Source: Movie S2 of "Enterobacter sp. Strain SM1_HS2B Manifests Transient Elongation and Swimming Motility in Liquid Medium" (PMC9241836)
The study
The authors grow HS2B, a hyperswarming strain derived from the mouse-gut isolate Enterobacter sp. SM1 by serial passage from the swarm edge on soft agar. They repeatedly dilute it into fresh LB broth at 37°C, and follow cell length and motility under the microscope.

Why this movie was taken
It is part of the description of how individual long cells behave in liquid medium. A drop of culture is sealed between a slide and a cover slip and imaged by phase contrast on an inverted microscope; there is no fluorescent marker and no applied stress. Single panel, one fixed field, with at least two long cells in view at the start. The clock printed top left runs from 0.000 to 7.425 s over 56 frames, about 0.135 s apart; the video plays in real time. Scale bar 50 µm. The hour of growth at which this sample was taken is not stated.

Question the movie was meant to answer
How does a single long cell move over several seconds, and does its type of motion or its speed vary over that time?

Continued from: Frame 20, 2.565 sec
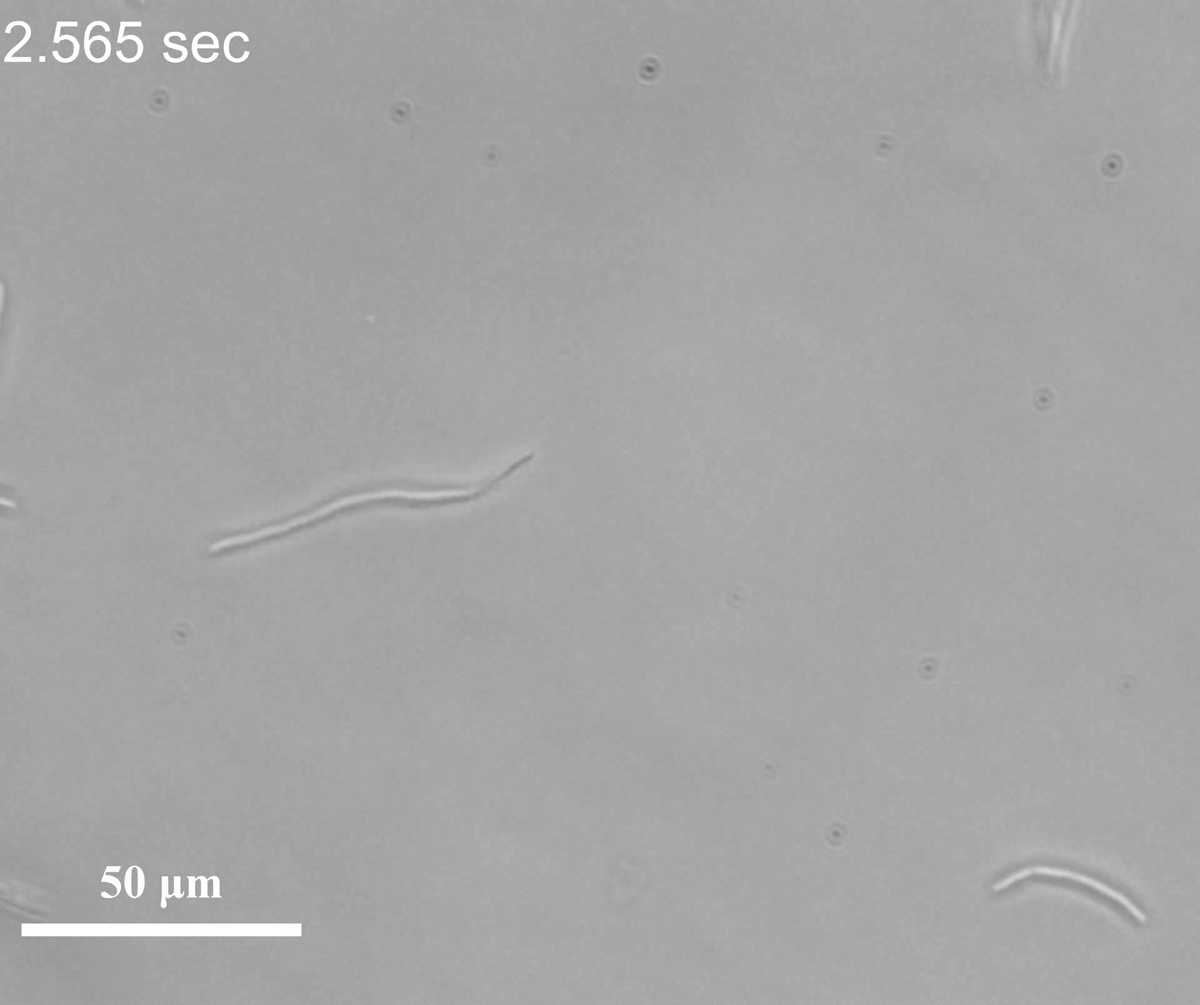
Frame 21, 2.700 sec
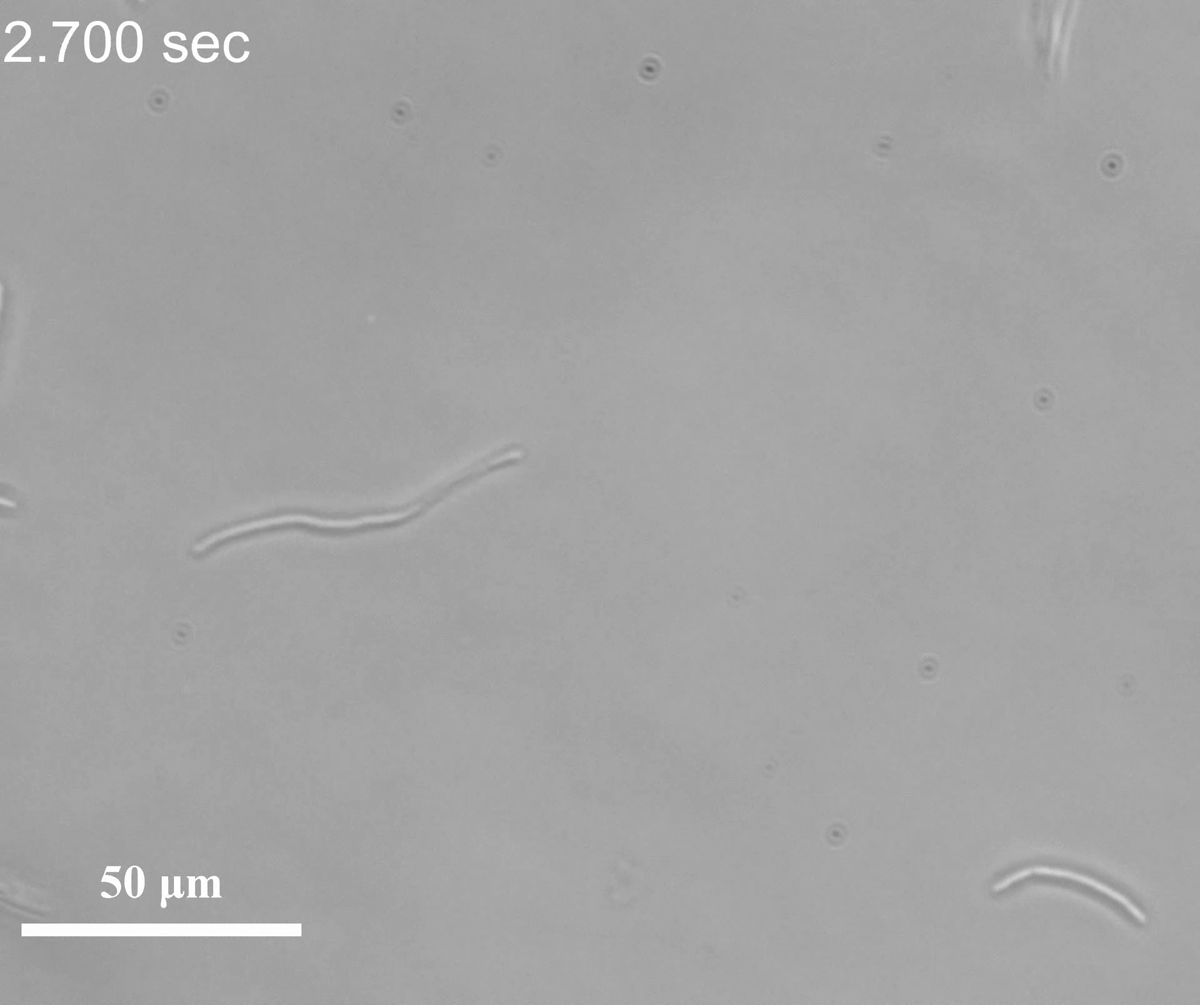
The filament is still swimming the same way and rolling, but its advance is smaller than in the last few intervals. Along the cell axis the leading end gains about 2.7 µm and the trailing end about 1.5 µm in 0.135 s, averaging roughly 16 µm/s against 20-25 µm/s at the two earlier matching steps of the roll. Net thrust may be weakening or drag rising. The end-to-end distance also grows by about 1 µm as the projected bends change, so one interval does not establish a slowdown.

The roll shows no matching pause. The crest and the kink behind it run about 10-14 µm toward the leading end relative to the body, the defocused stretch follows, and the trailing tip begins to regain bright contrast.

The end-to-end line keeps its tilt, whereas it swung back 5-6° after 2.160 s. Sampling a different roll phase could explain this, but a slow turn again becomes possible. The neighbouring filament stays still.

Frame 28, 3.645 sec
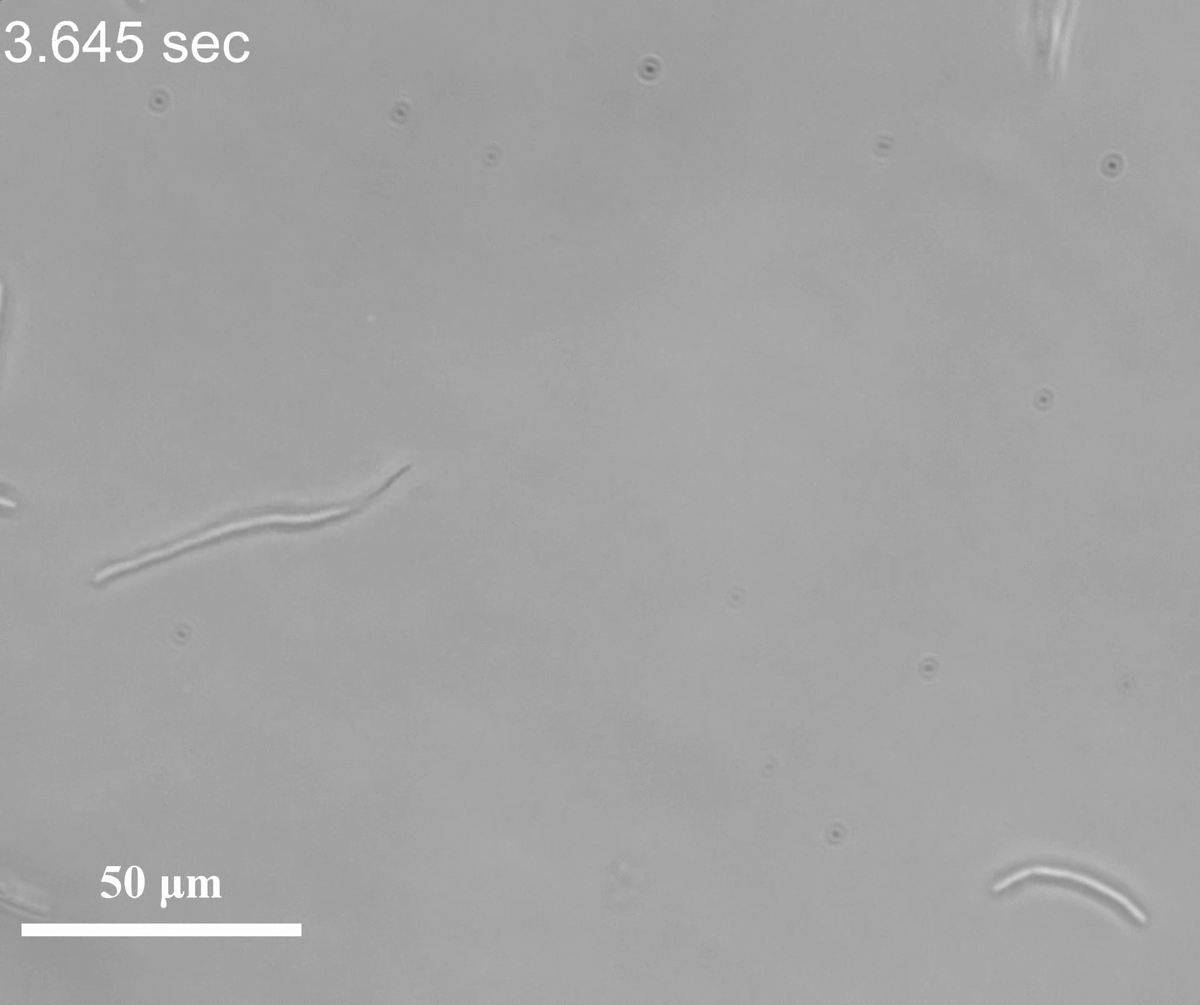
The filament keeps swimming the same way while rolling, so net thrust has now lasted about 2 s. Both ends advance roughly 19-20 µm in 0.945 s, averaging about 20-21 µm/s, against about 22 µm/s between 1.620 and 2.565 s. A modest slowing is therefore likely, but there is no new pause.

The roll has slowed too. Successive shapes now recur after 0.54 s, against about 0.47 s earlier, and the defocused trailing kink has returned 1.08 s after 2.565 s. The cell still covers 10-11 µm per turn, so advance and roll have fallen together. That fits weaker flagellar drive or greater drag near the glass, though coarse sampling leaves the roll change tentative.

The repeated bends favour a persistent body shape, grown in or held by steady load. Most of the tilt at 2.700 s was wobble, but between matching phases the heading turns by 1-2° each cycle in the same direction, about 3-4° since 2.565 s, and the path bends the same way. The cell is probably turning slowly while it swims. The neighbouring filament stays still.

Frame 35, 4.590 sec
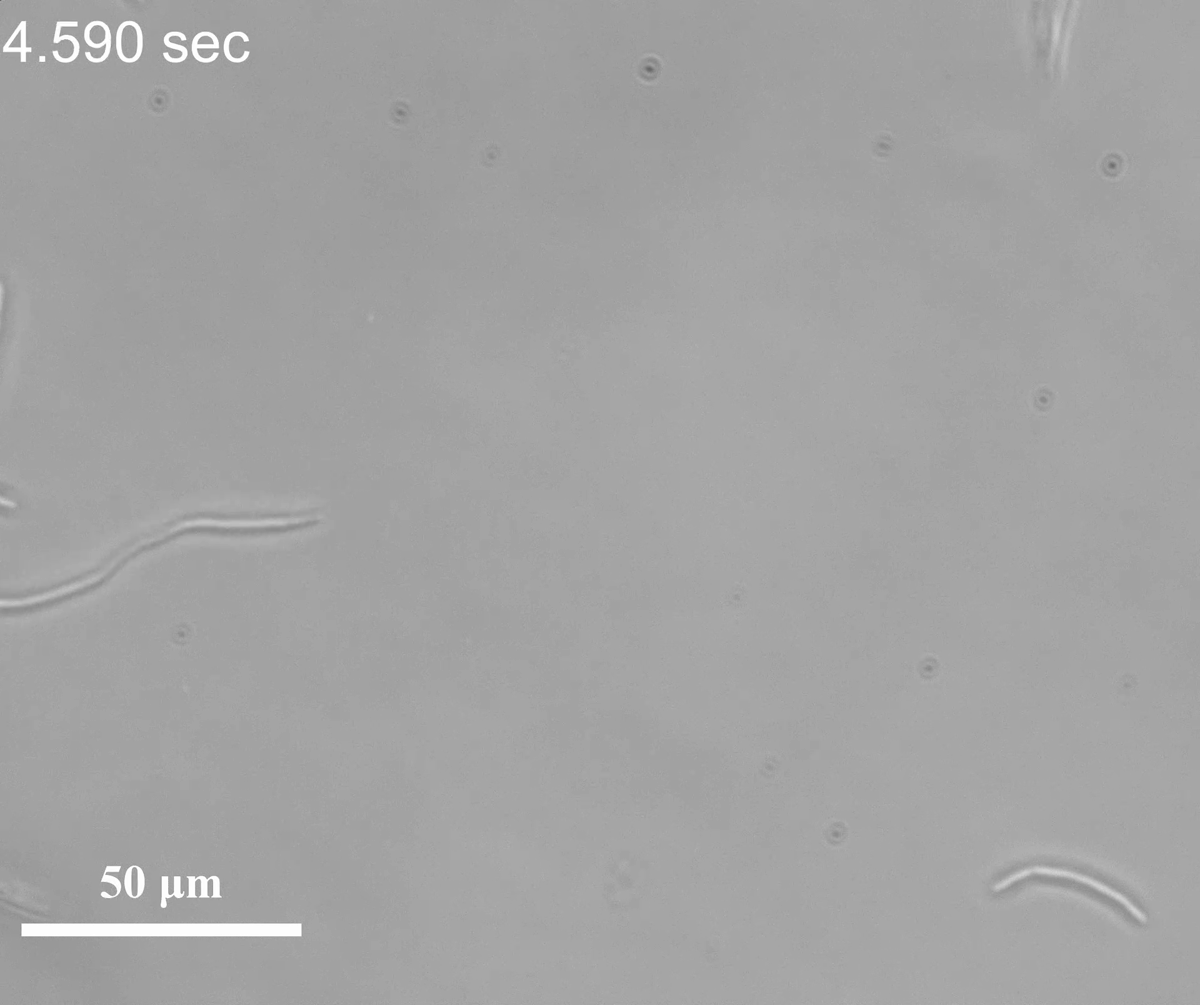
The filament keeps swimming the same way, and its drive looks steady: at three matching phases of the roll it advances 10-11 µm per 0.54 s, or about 19-20 µm/s, as it did in the last interval. The likely slowing has therefore levelled off rather than continuing towards a stall.

The bends and defocused stretch again run towards the leading end and recur after 0.54 s, so roll and advance stay in nearly fixed proportion. That fits steady flagellar torque on a persistently bent body.

Net thrust has now lasted about 3 s without a visible tumble or reversal. With many motors switching largely independently, as in filamentous *E. coli*, brief switches by a few probably average out, though this movie cannot show them.

The end-to-end line tilts by a further 1-2° between matching phases, in the same direction as before, so the slow turn probably continues. Drag near a surface can bend a swimming path, but nothing here shows the glass. The leading tip now reaches the field edge, leaving the trailing end as the reliable marker. The neighbouring filament stays still.

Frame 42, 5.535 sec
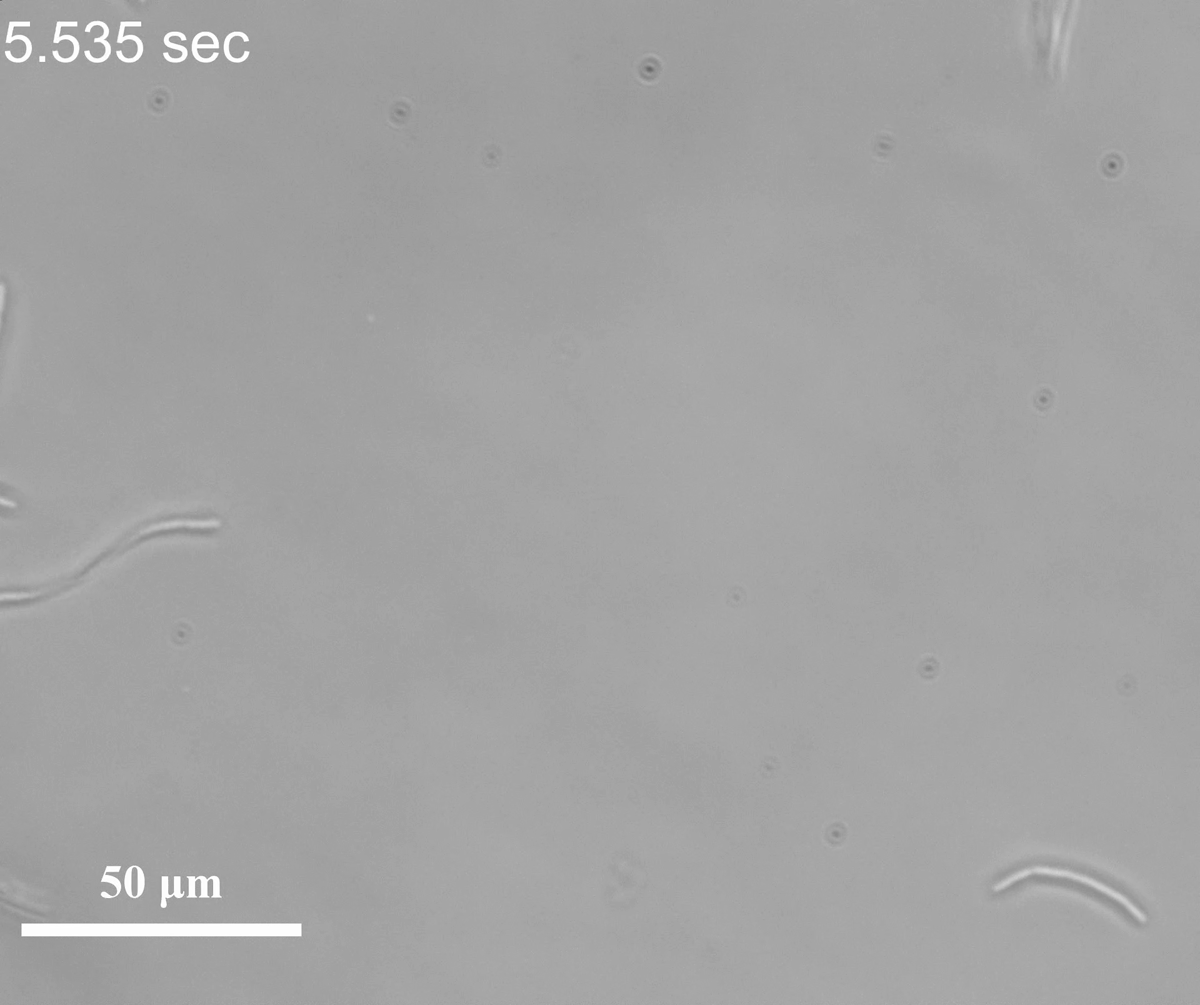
The filament keeps swimming the same way as it rolls, with no pause, reversal or tumble, so net thrust has now lasted about 4 s. Its trailing end advances about 9-10 µm per 0.54 s at three pairs of near-matching phases, or 17-19 µm/s. That is at most slightly below the last interval and within the uncertainty of the tip position, so drive still looks nearly steady after the earlier modest slowing.

The bends and defocused kink again start at the trailing tip and run forward. One repeat is inexact: the kinked tip is about 7 µm long at 5.265 s against 11 µm at 4.725 s, as if the roll lagged by a few hundredths of a second. Torque may have dipped or drag risen, but the following pair matches closely, so sustained slowing is unproven.

The leading part has left the field, so whole-body heading can no longer be judged. The neighbouring filament stays still.

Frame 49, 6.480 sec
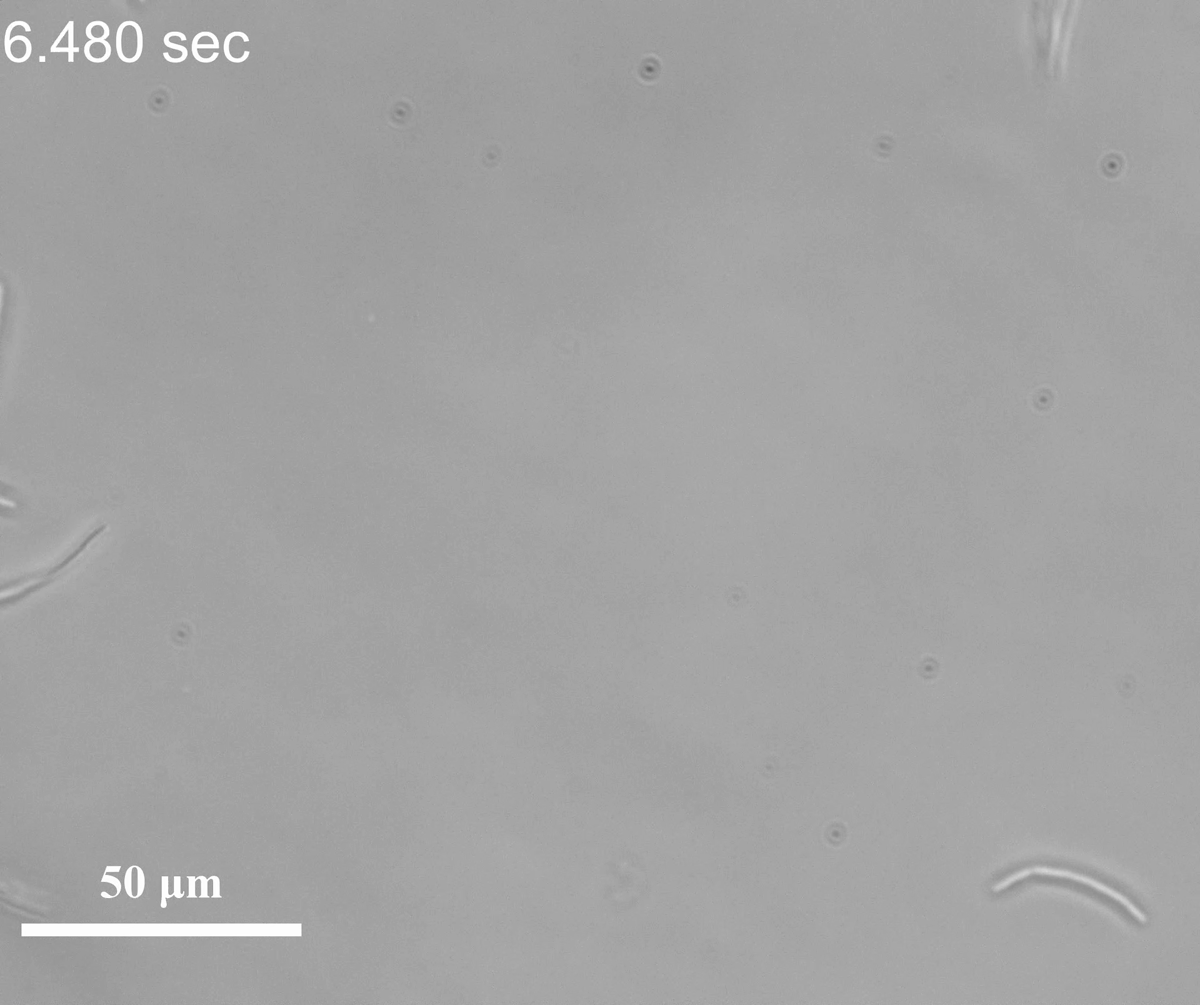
The filament keeps swimming out of the field with no pause, reversal or tumble, so net thrust has now lasted about 5 s. At near-matching roll phases its trailing end covers 10-11 µm in 0.54 s or about 13 µm in 0.675 s, or 18-20 µm/s. Drive is therefore not declining further.

The roll looks less regular. The defocused, kinked tip at 6.345 s is only about 7 µm long, against about 11 µm one expected cycle earlier (5.805 s). The tip is still kinked and defocused at 6.480 s, when a 0.54 s period would have brought back its bright contrast. This cycle probably stretched to about 0.6 s. A similar lag near 5.265 s was made up by 5.805 s, which suggests fluctuating torque or drag, perhaps from glass contact, rather than motors running down. Sparse sampling makes this tentative.

The neighbouring filament stays still, as does a cell at the field edge beside the swimmer, again arguing against flow.

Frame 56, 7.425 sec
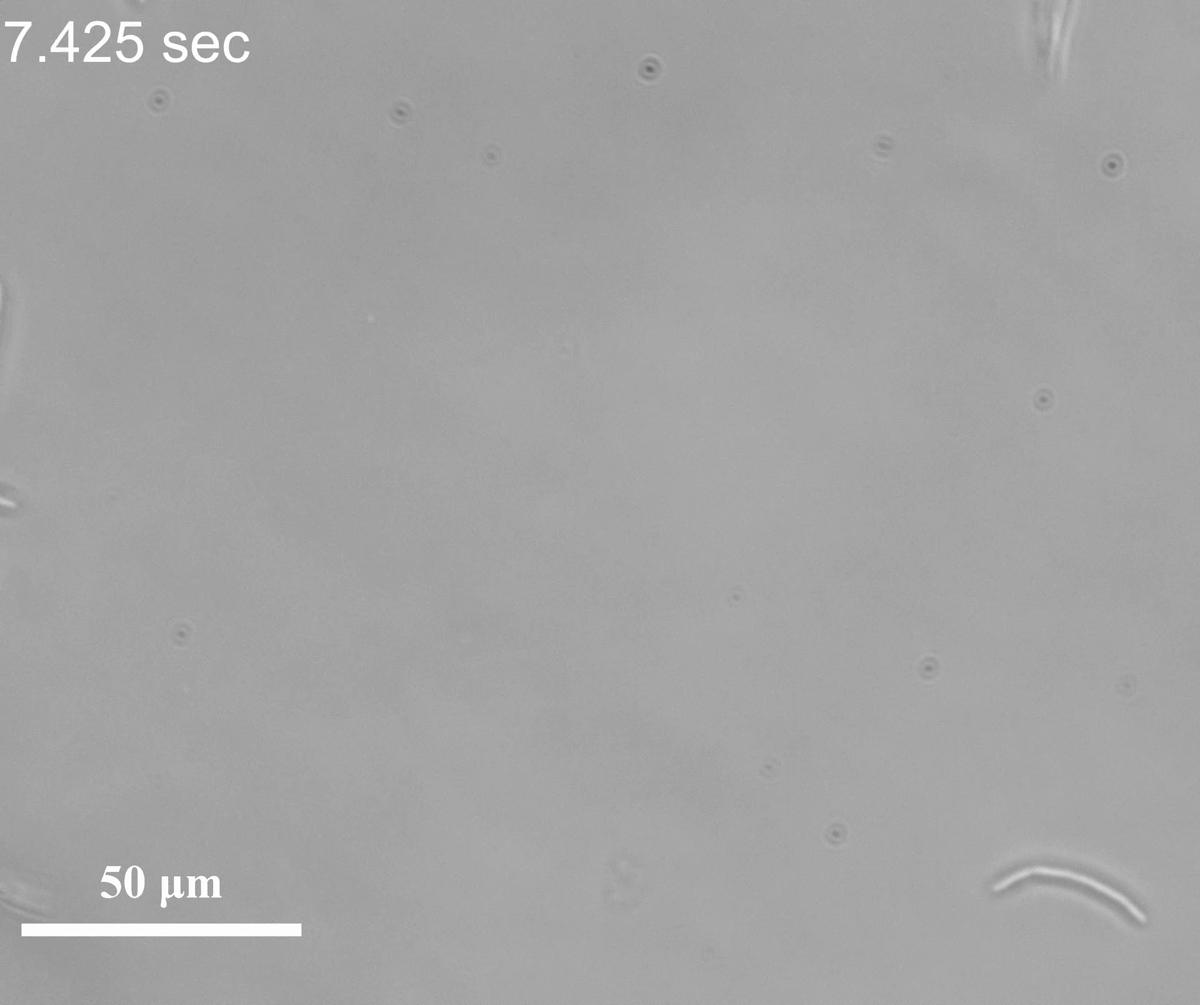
The filament swims out of the field still rolling, with thrust in the same direction for about 5.7 s until its tip is last seen at 7.290 s. By 7.425 s it has gone, with no visible pause, reversal or tumble. The defocused kink seen at 6.480 s returns at 7.020 s, and the tip then regains bright contrast. Over three near-matching 0.54 s pairs the tip moves about 12-13 µm, or 23-24 µm/s, against 18-20 µm/s before. The earlier slowing was therefore probably reversible, favouring fluctuating torque or surface drag over failing motors, although matching roll phases from so little visible body is uncertain.

Over the movie, this one cell rolled in place, paused and then swam persistently with modest speed changes. Regrouped flagellar bundles or release from the glass could explain the transition; without visible flagella, neither is established. The neighbouring filament never moved, so it may be inactive or stuck, and its stillness argues against flow carrying the swimmer.

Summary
The HS2B cell is a filament about 60-65 µm long that has grown without completing division. In related bacteria, such filaments swim with many flagella along their sides. These are invisible here, so their action is inferred. From 0.000 to about 0.8 s the cell rolled about its long axis, recurring about every 0.68 s, with little advance. The roll then slowed, and from 0.945 to 1.350 s the cell paused, keeping its bends. By 1.485 s roll and advance had begun again together, and over the next 0.3 s the cell reached about 20 µm/s. It kept that direction until its tip was last seen at 7.290 s, with a slow turn of a few degrees but no visible tumble or reversal.

Flagellar torque probably turned the persistently bent body, while net thrust depended on whether bundles pulled together or the body was free of the glass. Once under way, speed was about 20-25 µm/s, then mostly 18-20 µm/s from about 3 to 6.5 s, and perhaps 23-24 µm/s at exit. Roll took about 0.47 s per turn at first and about 0.54 s later, with some irregularity; through most of the swim the cell advanced 10-11 µm per turn. A nearby 30 µm filament stayed still throughout, arguing against flow.

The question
The type of motion does vary: this cell rolled nearly in place (0.000 to about 0.9 s), paused (0.945-1.350 s), then swam while rolling (from 1.35-1.49 s to 7.290 s). The change from no net travel to steady travel is clear for this one cell. The pause is slightly less certain, because a roll of exactly one turn per frame would also look still. The large speed change is from almost no advance to about 20 µm/s. The leading end moves about 12-13 µm from 1.620 to 2.160 s and 30 µm from then to 3.645 s, or roughly 23 and then 20-21 µm/s.

Speed variation during swimming is answered only partly. It is modest, close to tip-position error, and least certain after the leading end leaves view; nearly constant speed is a fair description. The movie does not show the cause, or how typical this cell is. In a companion movie of the same strain, six cells 50-72 µm long swam at about 29-37 µm/s, so this one is on the slow side.

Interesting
1. *Bend wave toward the leading end.* The swimming body's bends appear to run forward, which would tend to oppose propulsion. With the usual left-handed, counterclockwise flagella pushing from behind, this would suggest a left-handed body helix. Persistent curvature is fairly likely. Wave direction is uncertain, because faster backward rolling (about 5.6 turns per second) would look the same at this frame spacing. That is realistic: in the companion movie, sampled at 35 frames per second, similar cells roll at about 3-8 turns per second, with bends running forward in three and backward in three. The smooth slowing to a stop, and a roll that restarts in step with the advance, fit the slow reading more simply. Film at several hundred frames per second with depth tracking, and check curvature after stopping the motors with CCCP.

2. *Rolling without advance.* The early roll could mean that opposing bundles share torque while thrust cancels, or that glass holds the cell. Confidence in the uncoupling is moderate and in either cause low. Label flagella fluorescently and compare cells near and far from glass.

3. *A motionless neighbour.* It could be stuck, unflagellated or de-energised; its stillness is certain, the cause unknown. Stain flagella and membrane potential, and release it by gentle flow or optical tweezers.

